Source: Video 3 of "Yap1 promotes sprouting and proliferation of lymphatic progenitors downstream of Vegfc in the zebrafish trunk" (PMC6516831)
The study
The authors use zebrafish yap1 mutants, transplants and live reporters to test what the Hippo pathway effector Yap1 does in trunk lymphatic development, and how it relates to the growth factor Vegfc.

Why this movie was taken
It is part of the basic description of the YAP reporter in living, anaesthetised, laterally mounted embryos, with no mutation or treatment stated. Vessel-lining (endothelial) cells express human YAP fused to EGFP (green) and the nuclear marker H2B-mCherry (red), both from the fli1a promoter. The upper panel is the merge; DA is the dorsal aorta, PCV the posterior cardinal vein. The lower panel shows EGFP intensity as a heatmap inside the nuclei of parachordal lymphatic progenitors (PLs) only, masked using the red channel (red is high in the paper's similar heatmaps). Confocal time-lapse, 2 to 3 days post fertilisation; the caption gives 20–22 min intervals, and the printed clock runs from 0 to about 12 h 14 min in the usable frames. The file repeats frames, so the true interval per distinct frame is unsure. Scale bar 30 µm.

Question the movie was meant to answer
How does the nuclear EGFP-YAP signal in individual PLs behave over many hours of development?

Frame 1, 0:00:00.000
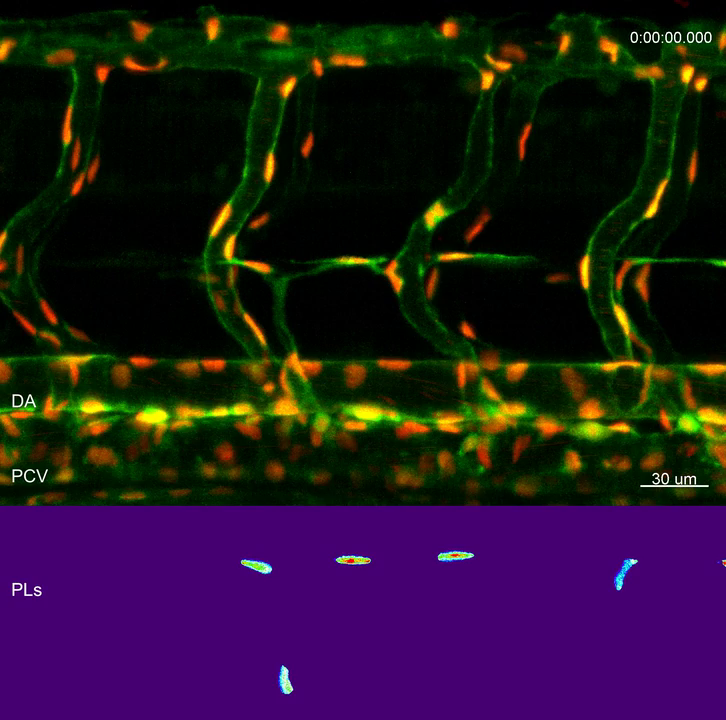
The trunk vasculature is at the stage when lymphatic precursors settle at the horizontal myoseptum, midway up the flank. Intersegmental vessels climb from the axial vessels (DA and PCV) to the dorsal longitudinal vessel. From other work, Vegfc acting through Flt4 draws secondary sprouts from the PCV; some turn intersegmental vessels into veins, while others supply PLs, which later migrate along arteries to build the thoracic duct and other trunk lymphatics.

Yap1 is a transcriptional co-activator. Hippo kinases phosphorylate it and hold it in the cytoplasm; when they are less active, it enters the nucleus and works with TEAD factors. The movie asks whether single PLs keep a steady nuclear YAP level or change it over hours.

At this moment several PLs lie along the myoseptum, with long thin processes reaching between segments, and one stalk still runs down toward the PCV, with a tracked nucleus near its base. EGFP-YAP is in nuclei and also fills processes, so the protein occupies both compartments. The nuclear signal already differs between PLs: two stretched along the myoseptum are highest, while the one beside an intersegmental vessel and the one near the stalk base are lower. Because fli1a drives the fusion, expression level could contribute as well as localisation.

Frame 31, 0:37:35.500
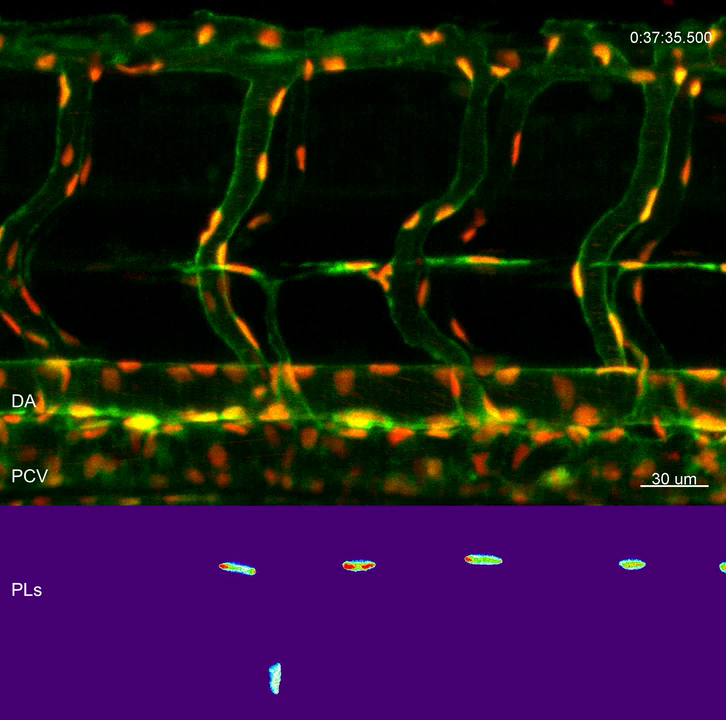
The PLs are migrating along the myoseptum, and their nuclear YAP levels are changing individually. One nucleus has slid roughly 15 µm along its process, away from the neighbouring intersegmental vessel; its EGFP-YAP peak has shifted to the trailing end without weakening clearly. The PL that hugged a vessel has turned the corner: its nucleus now lies flat along the myoseptum, and its nuclear signal has risen from among the lowest to an intermediate level. The middle PL, already highest, brightened further by 0:19 while hardly moving. The PL beside the first vessel also gained signal at one end, while the nucleus near the stalk base stayed low. Reduced Hippo signalling as a cell stretches and changes contacts could raise nuclear YAP, but nuclear flattening or reorientation could also concentrate the signal.

The thin link between one myoseptal PL and the stalk top has become barely detectable, so that cell is probably pulling free.

In an intersegmental vessel, a rounded endothelial cell filled with EGFP-YAP has given way to two adjacent nuclei, most likely a completed division, suggesting that this vessel is still adding cells.

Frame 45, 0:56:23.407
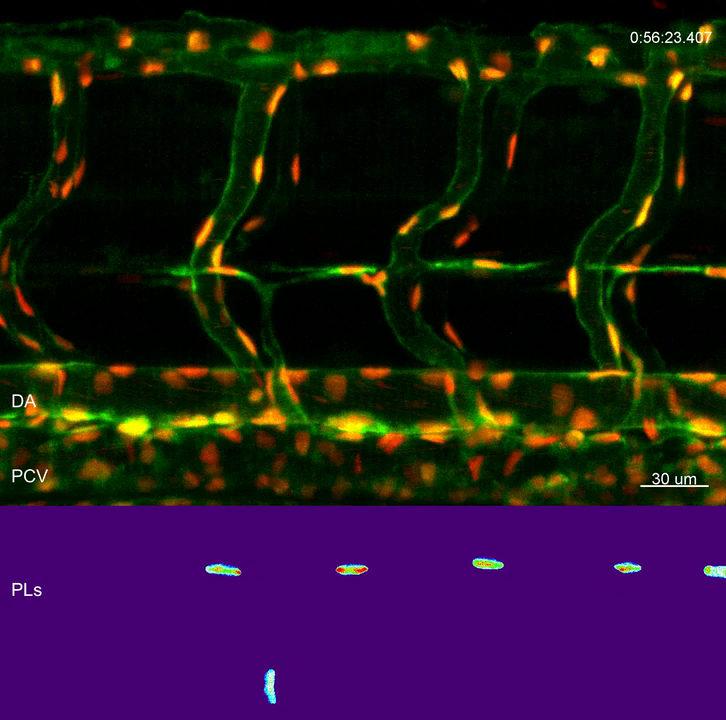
The PLs are still adjusting their contacts, and the middle one has kept or rebuilt its link to the stalk: a continuous EGFP-YAP-filled process now runs from it to the stalk top. My earlier suggestion that this cell was pulling free now looks wrong. The process probably thinned and refilled, or left the focal plane for a while.

Allowing for whole-embryo drift, the PL beside the first vessel and the one beyond the next vessel have each moved their nucleus about 4–5 µm along the myoseptum, and the latter's forward process has advanced with it. Both lost the strong EGFP-YAP peak at one nuclear end. The middle PL barely moved and stayed high, while the PL that had turned the corner gained a little more signal. The nucleus near the stalk base remained low. Neighbours in similar surroundings are therefore changing separately, which suggests cell-by-cell control of nuclear YAP, although small shifts within a nucleus could reflect its tilt or depth.

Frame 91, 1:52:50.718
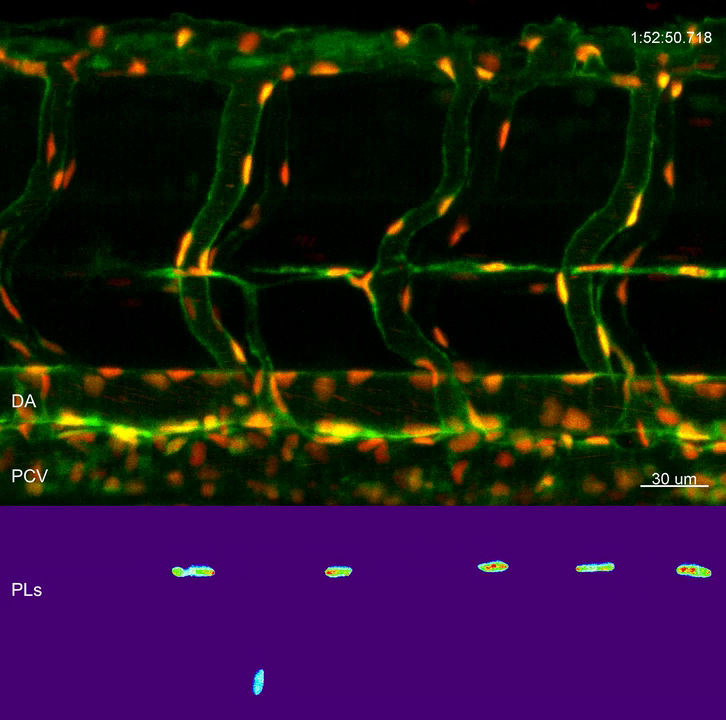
Two PLs on facing sides of a vessel are closing the gap between segments. After allowing for drift, the PL beyond the middle vessel has advanced about 7 µm and its process has reached the next vessel. The PL beyond that vessel has moved roughly 9 µm back toward it. There the nucleus first sent a slim lobe ahead, then the rest followed and stretched out, probably because it was squeezing along a narrow path. The PL at the first vessel has also moved about 8 µm onto that vessel, its masked nucleus now pinched in two, though an overlapping vessel nucleus could contribute.

Movement does not predict nuclear YAP: signal rose in the first advancing PL and fell in the stretched one. That weakens my idea that stretching or flattening raises it, although a thinner nucleus may simply look dimmer. The middle PL stayed put and dimmed slightly, its link to the stalk thin again. The nucleus near the stalk base remains still and low.

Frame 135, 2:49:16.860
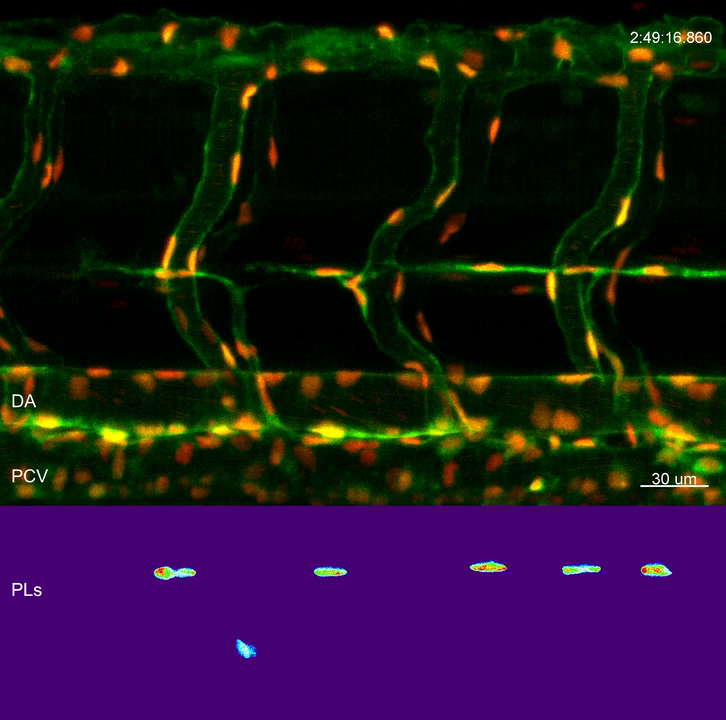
The PL near the stalk base has begun to climb. After staying put so far, its nucleus has moved about 14 µm dorsally along the stalk, bending and becoming irregular, probably because the narrow stalk deforms it. Its nuclear YAP stayed low, so this migration does not need a high nuclear signal.

The PL farthest along the myoseptum moved about 12 µm toward its neighbour, mostly in the first 40 minutes, then paused, still high and brightest at its leading end. Ahead of it, the PL on the vessel barely moved and stayed lower. Movement and nuclear YAP again appear uncoupled.

The PL at the first vessel now extends a process well beyond that vessel, and its nuclear signal has concentrated in the leading lobe. The middle PL brightened briefly, then eased, showing fluctuation without relocation. Its link to the stalk is again barely visible.

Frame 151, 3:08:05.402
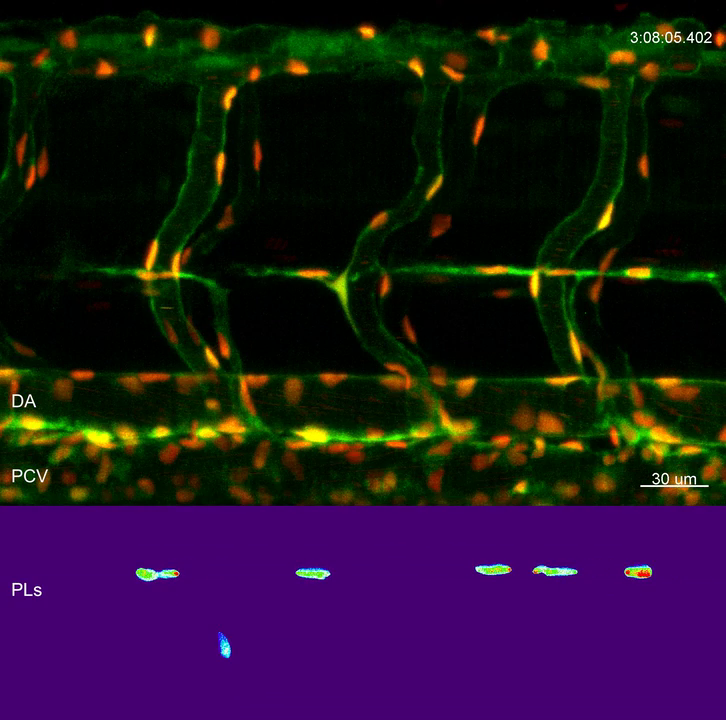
Two PLs are converging at the third intersegmental vessel, narrowing the space between their nuclei from about 25 to 9 µm in 19 minutes. Allowing for drift, the PL beyond the middle vessel advanced roughly 10 µm, while the one on the far vessel stretched about 4 µm toward it. The faster cell's nuclear YAP fell, leaving a small peak at its leading tip, so rapid movement again coincides with no nuclear rise. The new peak at its partner's front lies beside a vessel nucleus, which may contribute.

The farthest PL held its place yet gained signal. The PL on the stalk has nearly paused, its nucleus drawn into a slim teardrop along the stalk, still lowest.

At the middle vessel, EGFP-YAP now fills a triangular endothelial cell where distinct nuclei stood before. Nuclear envelope breakdown before division could mix the pools, but no condensed chromosomes are visible, so nuclear displacement out of focus remains possible.

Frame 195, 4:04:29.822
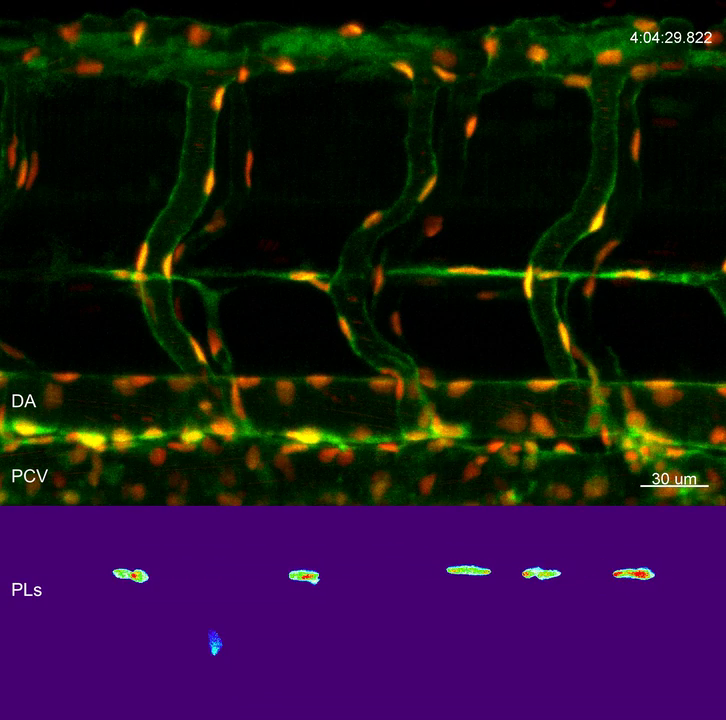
Several endothelial cells have probably divided. The middle-vessel cell stayed filled with EGFP-YAP at 3:26, then resolved by 3:45 into two nuclei, now about 22 µm apart along the vessel, supporting mitosis over my out-of-focus alternative. At 3:26 the farthest PL also swelled into a spindle and the first-vessel PL gathered into a compact oval, both saturated with EGFP-YAP. By 3:45 each had a paired or two-lobed nucleus and was dimming. Envelope breakdown mixing cytoplasmic protein with the nuclear pool, and rounding that thickens the cell, probably explain these peaks better than Hippo-regulated import. At the first vessel, the nuclear bar that had crossed the vessel is gone and two separate nuclei now lie about 8 µm apart, so this PL probably divided too, although a vessel nucleus adjoins the inner one. The farthest PL's earlier gain may have been preparation for division.

The convergence at the third vessel reversed: the nearer PL drew back roughly 7 µm and elongated, reopening the gap to about 14 µm, while their link persisted. The stalk PL hardly moved and dimmed further. The middle PL's late rise may include the adjoining daughter nucleus.

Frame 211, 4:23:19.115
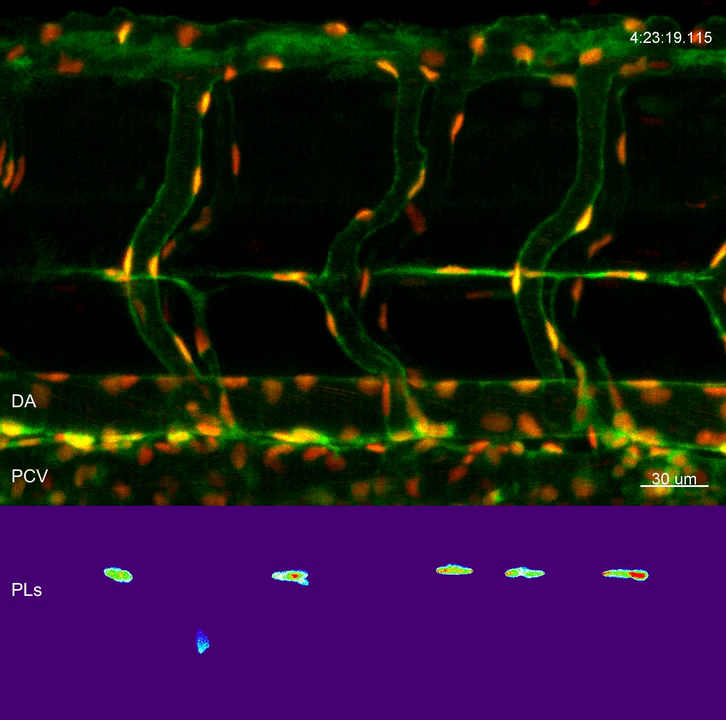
The farthest PL's probable division is resolving into two daughters with different nuclear YAP levels. Its paired nucleus has lengthened and narrowed between the lobes. The leading lobe is about 3 µm further along the myoseptum after drift and is strongest in EGFP-YAP, while the trailing lobe is thinner and dimmer. Unequal re-import after mitosis is possible, but the plumper daughter may simply be optically thicker.

At the first vessel, the two nuclei have slid together until they share one compact oval in the heatmap, and the peak has gone. H2B still shows two overlapping bodies, so the daughters of this probable division seem to be staying in contact, unlike the farthest pair.

The PL beyond the middle vessel shortened about 3 µm, yet its gap to the vessel PL held near 14 µm, so the withdrawal has paused. The stalk PL stayed still and low.

Below the third segment, a sprout over the DA now has a continuous EGFP-YAP-filled process, and the nucleus inside has stretched a few micrometres dorsally. This is probably another cell leaving the PCV.

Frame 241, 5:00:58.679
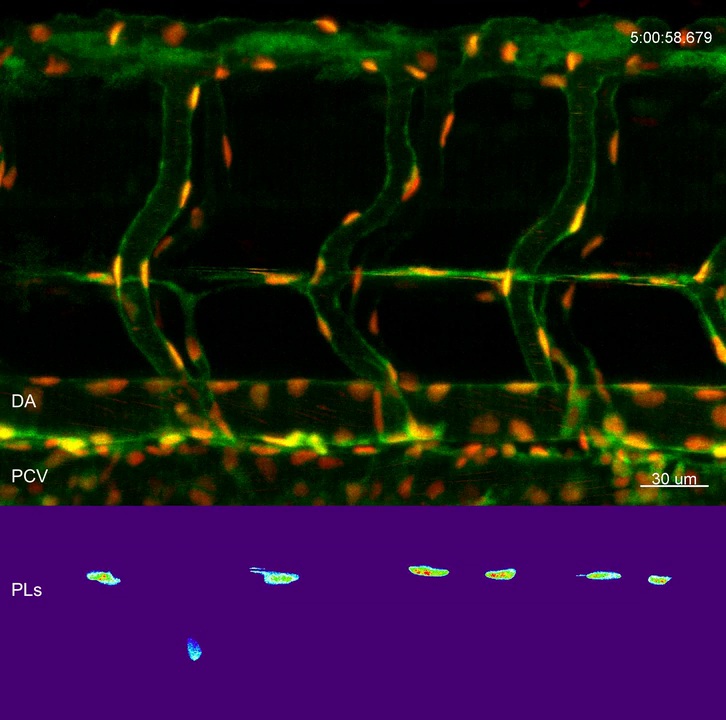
The farthest PL has completed its division: its two daughter nuclei separated from about 11 to 22 µm within 19 minutes, then slowed, reaching roughly 25 µm. The leading daughter did almost all of the travelling, toward the next vessel, while its sister stayed put. The leader's nuclear YAP remains higher, though its peak has shrunk, so part of the difference may be the rounded post-mitotic shape relaxing.

The PL beyond the middle vessel resumed its withdrawal, moving another 7–8 µm away from the third vessel. The vessel PL shortened and followed about 6 µm, keeping the gap nearly constant, as a connected pair might. Both gained nuclear YAP, unlike earlier movers, although compaction and an overlapping vessel nucleus could inflate the vessel PL's rise.

The stalk PL remains stationary and low. Over the DA, the new sprout's nucleus climbed about 6 µm, supporting departure from the PCV. Thin tails on two masked nuclei are scan-motion artefacts.

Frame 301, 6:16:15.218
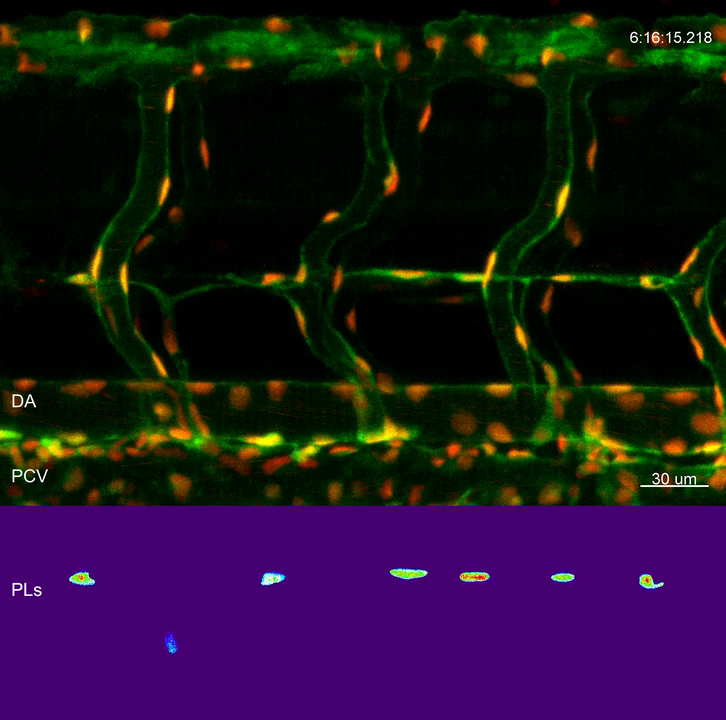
The two daughters of the farthest PL are spreading apart in opposite directions, widening their nuclear spacing from about 25 to 37 µm while keeping a thin connecting process. This time the trailing sister does most of the work: after drift it travels roughly 10 µm back toward the third vessel, progressively, and its nucleus shortens. The leader rounds up where its process meets the next vessel and its nucleus curls into a crescent round a small EGFP-YAP-lined loop, perhaps a cell margin folding round a contact. Its peak persists beyond an hour after division, making a brief post-mitotic shape effect a weaker explanation for the sisters' difference.

At the third vessel, the retreating PL stops and dims, whereas the vessel PL holds its place and becomes brightest of all. Connected neighbours therefore diverge after rising together.

The sprout cell over the DA has probably divided. Its nucleus fills with EGFP-YAP at 5:19 and two nuclei follow by 5:38; one stays above the DA, while the other appears to drop back toward the PCV.

The middle PL moves about 5 µm toward its vessel, compacts and dims; its link to the stalk is clear again. The stalk PL rises only about 3 µm and fades further, so nuclear YAP still does not track movement.

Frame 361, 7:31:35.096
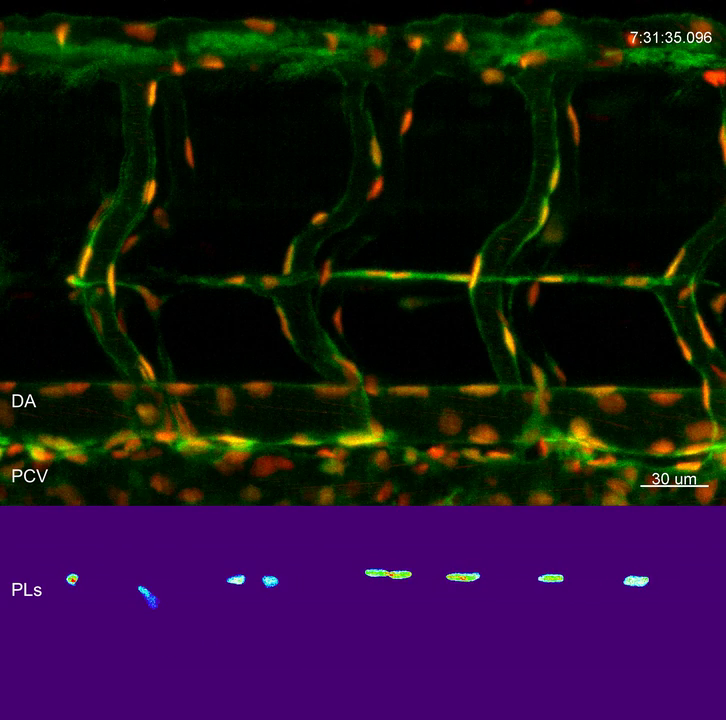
Two more PLs divide almost in step. By 6:54 the middle PL and the retreating PL beyond the middle vessel have rounded up, filled with EGFP-YAP, and the second is near saturation. By 7:13 the middle PL has two separate nuclei, about 15 µm apart and both dimmer than the mitotic cell. Its neighbour's paired nucleus is only now drawing apart, to about 10 µm. An endothelial cell in the third vessel follows the same sequence, so transient peaks from mitotic mixing and rounding recur here and should not be read as Hippo-regulated import.

The stalk PL climbs by stretching its nucleus and then releasing the rear. From 6:16 to 6:54 the leading end creeps up the stalk while the trailing end stays anchored, so the nucleus lengthens from about 10 to 21 µm; the heatmap catches only its trailing part. By 7:13 the rear has sprung up about 15 µm and the shortened nucleus bends at the stalk top toward the first vessel. Its nuclear YAP is lowest when it is most stretched, then gains slightly at the leading tip. The link to the middle PL's daughters is barely visible again.

The earlier daughters scarcely move. The leader's loop closes and its peak fades below its sister's level, so their difference was not lasting as I had suggested.

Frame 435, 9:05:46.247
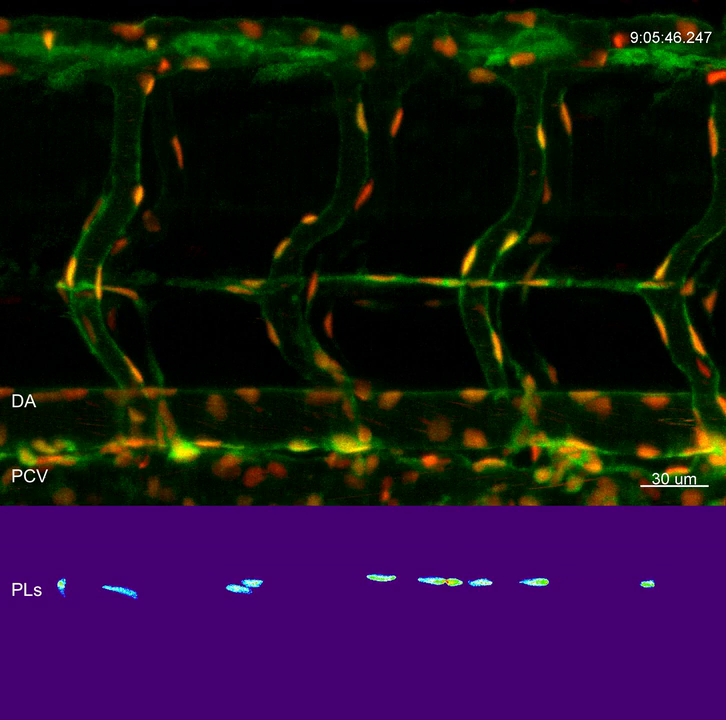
The youngest daughter PLs are rearranging. The stalk PL has turned off the stalk, its nucleus flattening and its tip advancing about 10 µm toward the first vessel. Its long-low nuclear YAP has risen to an intermediate level, also relative to H2B, though reorientation may help.

Sisters behave differently. The middle pair first stayed apart, then drew together from 15 to about 6 µm until their nuclei overlapped, so division does not guarantee dispersal. The pair beyond the middle vessel separated quickly between 8:09 and 8:28, one sister travelling roughly 16 µm to meet the vessel PL while the other stayed put. A nucleus now lies across the third vessel, probably the vessel PL pushed or migrating forward and dimmer than before, though crowding leaves its identity uncertain. The peak at their junction may reflect overlap.

The older leader moved about 10 µm onto the far vessel and regained signal without rounding for mitosis. The first-vessel nucleus dims as it draws out along the vessel wall, but its H2B falls too, so this need not be YAP leaving the nucleus.

Two cells on fainter, probably deeper strands near the third segment also split into paired nuclei by 7:50, so proliferation extends beyond the tracked PLs.

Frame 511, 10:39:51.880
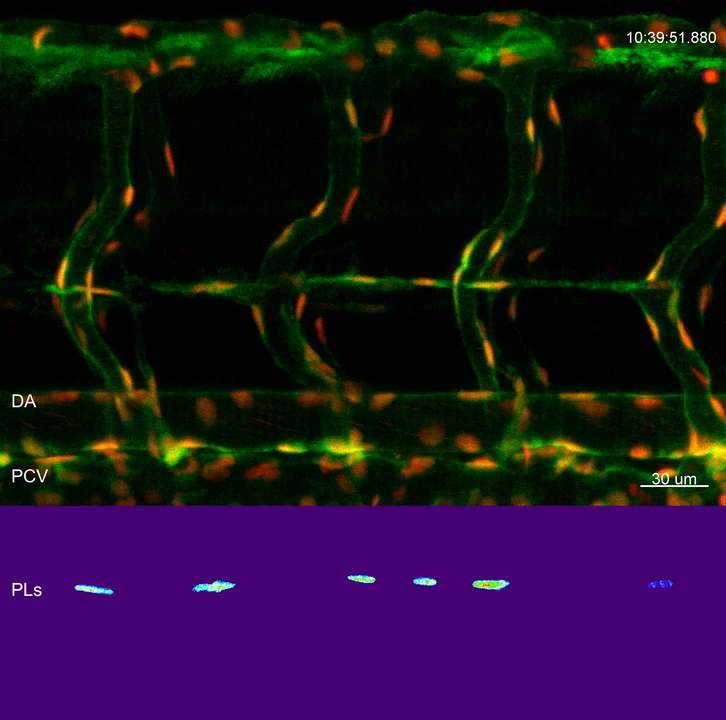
The PLs are regrouping. The older trailing sister travels about 11 µm back to the third vessel, mostly before 9:43, and ends up with its nucleus against or over a neighbour's. The strongest nuclear YAP now lies there, so overlap probably contributes. Four tracked nuclei here become two masked shapes, leaving some identities uncertain.

The middle pair separates to about 13 µm, then overlaps again while shifting roughly 9 µm away from its vessel, showing that contact between sisters is reversible. The stalk PL advances about 8 µm toward the first vessel and brightens slightly, so its earlier rise has lasted.

The first-vessel PL drops out of the heatmap by 10:21. The dim nucleus there slides ventrally along the vessel wall, leaving an EGFP-YAP-filled process at the myoseptum. It may be a PL leaving along the vessel, as PLs do along arteries in other work (PMC9042226), but an adjacent vessel cell could be confused with it.

The older leader's nucleus crosses to the other side of the far vessel by 9:24, shifting about 16 µm. Its EGFP-YAP and H2B fall together, so depth or a switched identity explains the abrupt drop better than nuclear export.

Behind the third vessel, one nucleus becomes two that move apart along a fainter vessel, probably an endothelial division. On the third vessel itself, an endothelial cell fills with EGFP-YAP but stretches rather than rounds, so mitosis is uncertain.

